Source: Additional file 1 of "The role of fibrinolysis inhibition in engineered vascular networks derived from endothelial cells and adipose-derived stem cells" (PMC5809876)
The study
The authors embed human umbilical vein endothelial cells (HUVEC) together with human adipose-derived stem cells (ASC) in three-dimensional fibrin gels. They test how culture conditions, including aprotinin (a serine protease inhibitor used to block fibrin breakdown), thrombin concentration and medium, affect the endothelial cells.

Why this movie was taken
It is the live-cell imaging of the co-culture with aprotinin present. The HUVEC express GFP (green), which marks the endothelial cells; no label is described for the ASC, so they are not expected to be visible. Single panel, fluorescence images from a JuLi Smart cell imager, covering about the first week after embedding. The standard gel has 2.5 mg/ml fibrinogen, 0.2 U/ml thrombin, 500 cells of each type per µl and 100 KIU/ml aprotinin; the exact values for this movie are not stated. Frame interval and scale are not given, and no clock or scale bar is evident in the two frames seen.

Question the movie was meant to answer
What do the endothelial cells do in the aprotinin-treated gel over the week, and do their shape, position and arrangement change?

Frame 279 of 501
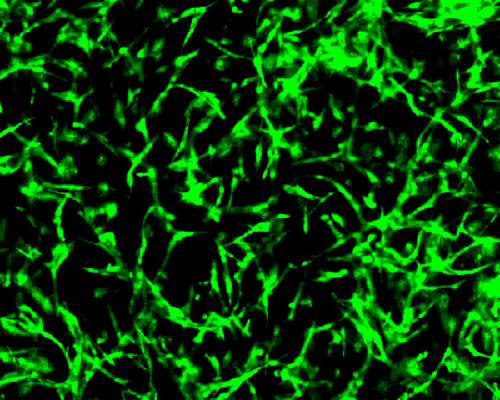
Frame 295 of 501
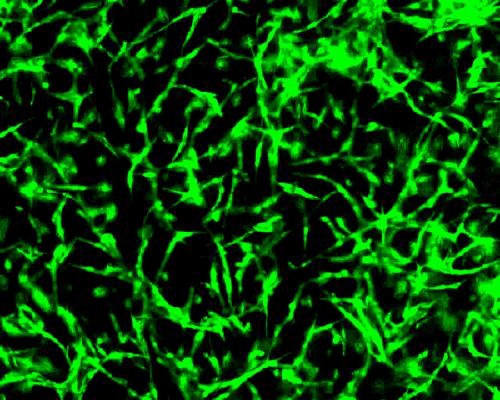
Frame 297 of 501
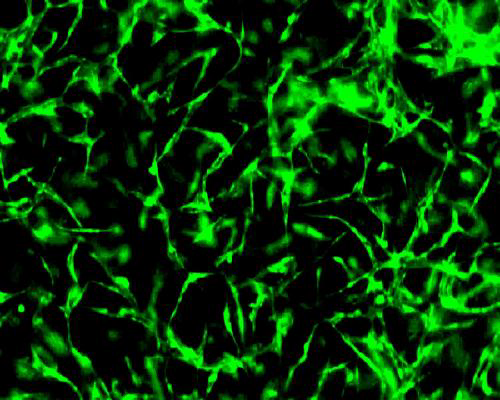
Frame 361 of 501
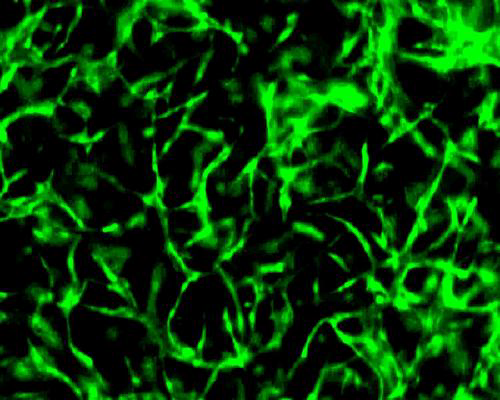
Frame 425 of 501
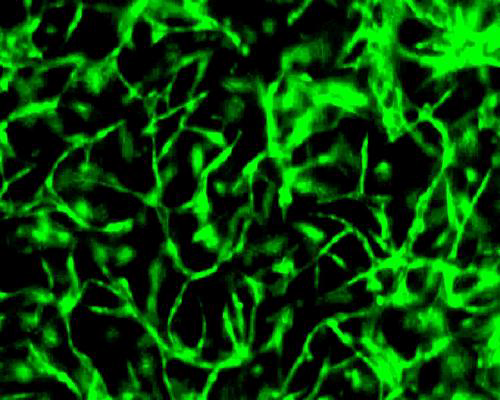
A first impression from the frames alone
One cell reaches the same target along the same line several times, apparently starting before the refocus. Seen: around frames 272-286 a dim vertical strand already rises from this junction to the cord above. After the refocus a hair-thin thread follows a similar line (about 297-343), is gone by 358, returns near 386-401, is lost by 425, returns from about 443, strengthens to 486-489, and has mostly gone by 501. The foot stays in place throughout. Known: endothelial tips probe and retract. Inference: random probing should change direction, so repeated use of one line suggests a lasting guide such as a tensed fibrin bundle, matrix left by the first contact, a retained subresolution tether or an unlabelled ASC. The cycles could reflect tension building until a weak tip adhesion fails. The notes counted three contacts; the earlier strand may be a fourth, if it is the same cell.

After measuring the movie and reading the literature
Endothelial cell re-bridges one gap along one line
In a week-long movie of blood-vessel cells in fibrin gel, one anchored cell joined a neighbouring cord, lost the visible link and re-formed it along the same line; whether a track in the gel, the cell's own fixed direction or a thread too faint to see explains this cannot be told from this movie.

The decisive tests, labelled fibrin and stromal cells, z-stacks, cutting the line or blocking contraction, cannot be run on this single-plane movie. The event is therefore established for one cell, and its cause is not.

A slender GFP-labelled endothelial cell stands on a branched foot and faces a dense cord across about 25 pixels. Aligning the film across the refocus (about 40 pixels down, 12 right) shows the same cell and neighbours beforehand. The gap first closes at about frame 272 and stays bridged to 295. A remnant at 297-299 fades by 303. Thread signal returns at 316-346 with a dip, is at background at 352-378, returns at 383-416, is lost at 418-430, and returns from about 434, becoming a strong bridge at 484-494 and withdrawing, incompletely, by 501. A strict automatic count gives two losses and two regains. Frame time, about 20 minutes, is inferred from one week over 501 frames.

It is not drift or a splice, and in the last episode material moves from the body into the gap and back. However, the background is clipped, so "gone" means below the display floor, and thread signal correlates moderately with focus measures (-0.49, -0.47), probably through slow trends.

The line is held to about two pixels, with no probing at 24 degrees or more in 205 frames. This does not demand a guide: the thread is nearly collinear with the anchored body. Around free ends in general, once-occupied dark pixels are regained more often than never-occupied ones (36% against 8% in the forward cone), and this survives stricter thresholds. But it is alike at all angles, so it shows persistence of place and not guidance along a line, and focus depth could contribute. Counted by patch, 38 of 108 lost patches were mostly regained, 55 of 108 not at all, and 2 of 108 twice. Repeated re-bridging is thus unusual here, not common.

In the 297-346 period the thread is brighter at the cord end and reappears in about one frame, which suits a retained thread or a process from the cord; later episodes grow from the spindle.

The passages read in the source paper report only network formation; all six figures were opened and none shows this. Aprotinin leaves no visible fibrin tubes, while basement-membrane proteins are laid down. Fibre alignment before endothelial contact is known (PMC10797481). What remains new is one cell losing and re-forming one link on one line. Anchored axial re-extension is my favoured reading, at about even odds; a hidden persistent thread is the main rival, and a tension-failure cycle is untested.

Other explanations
1) Retained thread below the display floor, refilled at times (about 0.30). For: clipped background; remnant straight after the bridge; thread brighter on the cord side at 297-299 (86, 70, 18, 26, 14 from y 116 to 132); at 316 it rises from 10 to 42 in one frame with no tip growing up to it, so in that episode the spindle may not be the reacher. Against: the 383-404 and 437-494 episodes grade from the spindle upward with the tip advancing. Not excluded.
2) Focus or depth change (about 0.08). For: single plane, and the -0.49 and -0.47 correlations. Against: sharpness does not cycle, stage still, body material moves with the last episode.
3) Axial probing with no track at all (about 0.12). For: thread collinear with the body; never-occupied pixels are also gained more ahead of a tip than to its side (8.1% v 3.4%); the place effect is not angular. Against: only the once/never difference, which is confounded.
4) Unlabelled ASC as guide: invisible, untested.
5) Open proteolytic tunnel: less likely; dark fibrin tubes in source Fig. 1 only without aprotinin.
6) Different cells before and after the refocus: unlikely, landmarks match.

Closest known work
Nearest opened: PMC10797481 (passages): endothelial pairs on deformable fibrous matrices align the fibres between them about 20-30 min before directed extension and contact; 2.5 mg/ml fibrin gels also used. Same: endothelial extension to a neighbour in a fibrous matrix. Left as new: loss and re-forming of one contact on one line over hours, in one cell, cause unknown.
PMC2711623 (passages): fibroblasts and mesenchymal stem cells on fibrin bundle and align the gel; a possible guide, no repeated contacts in those passages.
PMC12702683 (passages): zebrafish tip cells extend and retract in various directions, then go directly to target; here the loss and return are on one line.
PMC6946139 (passages): protrusion and retraction of sprouts at minute to second scale; much faster.
Memory leads only, not found by search: repeated touching and parting of endothelial pairs on compliant gels; vascular guidance tunnels. The first, if read, may make this ordinary.

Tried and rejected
Drift, splices, repeated frames as cause after frame 298: rejected. Parallel lines 14 px to either side: the on-off pattern is absent. My earlier wording 'retracing is common in this gel': withdrawn, because counted by patch 38 of 108 are mostly regained, 55 of 108 not at all, and only 2 of 108 twice. Threshold flicker as the source of the regain ratio: not supported, the ratio rises with stricter settings. Angular guidance: not supported, ratio alike at all angles. Recurrence census: 9 components with three on-episodes including the target at (367,125), but some are blurred blobs, so an upper bound. Body width has whole-pixel steps and is weak; upper-body axis fit is noisy. First Hessian run failed and was redone.

